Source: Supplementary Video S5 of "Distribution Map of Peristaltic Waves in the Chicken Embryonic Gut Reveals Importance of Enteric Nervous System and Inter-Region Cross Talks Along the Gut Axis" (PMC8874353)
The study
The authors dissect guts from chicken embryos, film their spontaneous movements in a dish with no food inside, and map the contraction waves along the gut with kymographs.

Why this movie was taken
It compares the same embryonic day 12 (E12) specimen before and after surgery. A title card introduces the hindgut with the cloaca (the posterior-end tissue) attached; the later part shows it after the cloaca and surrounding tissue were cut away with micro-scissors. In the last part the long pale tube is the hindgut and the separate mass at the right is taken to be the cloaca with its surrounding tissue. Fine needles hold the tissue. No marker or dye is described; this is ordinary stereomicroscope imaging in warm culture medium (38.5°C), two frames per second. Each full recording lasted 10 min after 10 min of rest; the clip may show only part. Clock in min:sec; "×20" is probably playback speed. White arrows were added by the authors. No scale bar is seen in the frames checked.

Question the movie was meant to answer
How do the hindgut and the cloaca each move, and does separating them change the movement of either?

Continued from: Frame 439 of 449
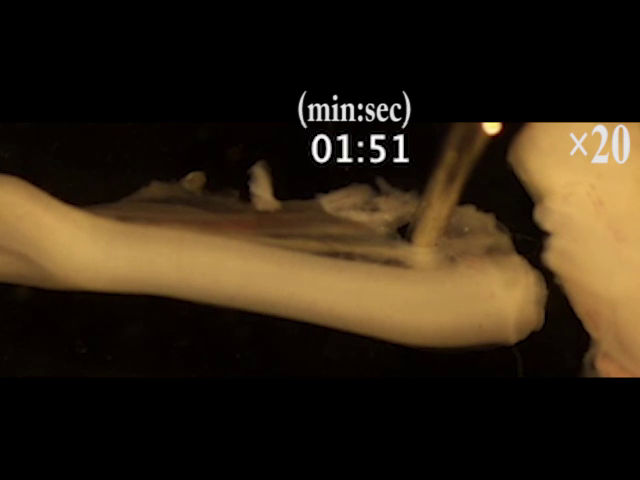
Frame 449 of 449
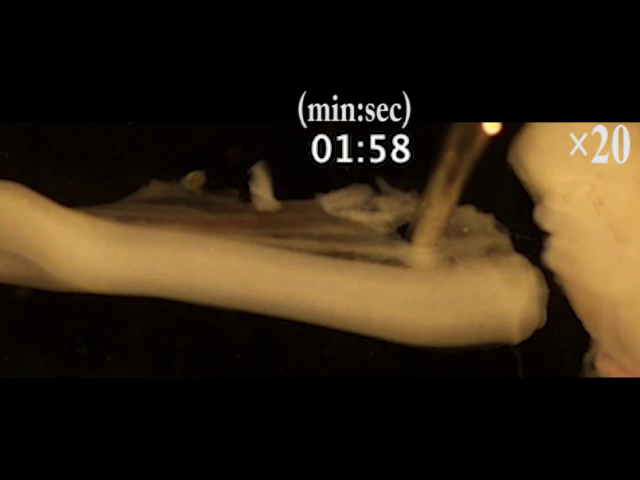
The isolated hindgut is back in its pause, relaxing and lengthening slowly after its second wave. The bend shifts a little away from the cloaca while the cut end creeps slightly toward the cloacal mass, most of it by about 01:55. No ring crosses the tube and mid-tube width holds, so falling longitudinal muscle tension and elastic recoil probably account for this. The upper wall beyond the bend drops slightly, but the sloping tube is sliding lengthwise, so this is not clear narrowing and no third wave can be called.

The clip ends with the cloacal mass still motionless after nearly two minutes. The hindgut made two waves before and two after separation, whereas the strong posterior pull appeared only while the parts were joined. This supports hindgut activity normally triggering the posterior end, through muscle excitation, nerves or stretch. Cutting injury and a cloacal rhythm slower than this clip remain possible, as does contraction in parts of the cloaca out of view.

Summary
The E12 hindgut behaves as a self-exciting muscular tube: brief rings of circular contraction travel toward the cloaca, and the wall relaxes behind them. Excitation probably spreads between coupled smooth muscle cells, perhaps helped by enteric nerves. While intact, the hindgut sent a wave from just past the bend at 00:16 to the cloacal junction at 00:33. As the ring entered the neck, muscle at the posterior end abruptly pulled the whole tube toward the cloaca while a lobe on the cloacal side moved to meet it. The pull peaked around 00:35–00:37 and slowly let go. After a quiet pause, a second wave was clear at 01:24 and reached the junction by 01:41; the pull peaked at 01:44–01:45 and both sides recoiled. No cloacal contraction was visible between cycles.

After separation, with the clock restarted, the isolated hindgut made two waves in the same direction, about a quarter slower. Rings were clear between bend and mid-tube at 00:30 and 01:20 and reached the last segment around 00:47 and 01:37. The cut end bulged ahead of each ring and drew back as it arrived, without the strong pull, and the cloacal mass stayed still to 01:58.

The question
The movie answers this partly. It shows clearly that the hindgut starts and carries waves toward its posterior end without the cloaca (frames 327–439), much as it did when joined (frames 82, 168–184). The posterior end gave a strong pull after each intact wave (frames 84–97, 185–197), with the tube and the cloacal lobe closing on each other, so the force arose at or beside the junction. No such pull followed the isolated waves (frames 383, 439), and the detached cloacal mass did not visibly move. Separation therefore changed posterior movement most, which suggests that hindgut waves normally trigger it. Later work agrees: artificial waves started in the hindgut by light evoke cloacal contractions, and isolated cloacae mostly fall quiet yet still contract when stimulated (PMC10245550), which makes simple injury a less likely cause of their silence. This movie alone cannot settle whether the pulling muscle is cloacal or in the neck, or what signal crosses the junction. It shows one specimen, two waves per condition.

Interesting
1. The posterior pull began as each ring entered the neck and did most of its shortening in about two seconds, whereas the wave took some 17 seconds to travel the tube. A slow wave thus seems to trigger a fast, nearly synchronous contraction. Direct muscle excitation, a nerve relay, stretch, or release from inhibition could do this; blocking gap junctions provokes irregular contractions in isolated cloacae (PMC10245550), which favours a restraint that wave arrival lifts. The repeat is convincing, the mechanism unknown. Calcium imaging across the junction with tetrodotoxin, or cuts of only the nerve or only the muscle, could separate these.

2. The open cut end bulged by about one-sixth of the tube's width as each ring approached and drew back on its arrival, while tissue just inside moved much less lengthwise. Circular squeezing of contents or wall is the simplest cause, with longitudinal muscle a possible contributor. Confidence is good for the movement and low for the cause. Tracking surface marks while imaging calcium in each layer would test it.

3. Waves came about 68 seconds apart before surgery and about 50 seconds apart after, yet travelled more slowly after: about 18 rather than 13–14 seconds from just past the bend to the needle. Muscle excited again sooner may have recovered less and conduct more slowly, or losing cloacal tension may change both. Both isolated waves agree, but there is one interval per condition and injury or time in the dish could act too. Full 10-minute recordings from many guts, with sham cuts and reapplied tension, would test it.

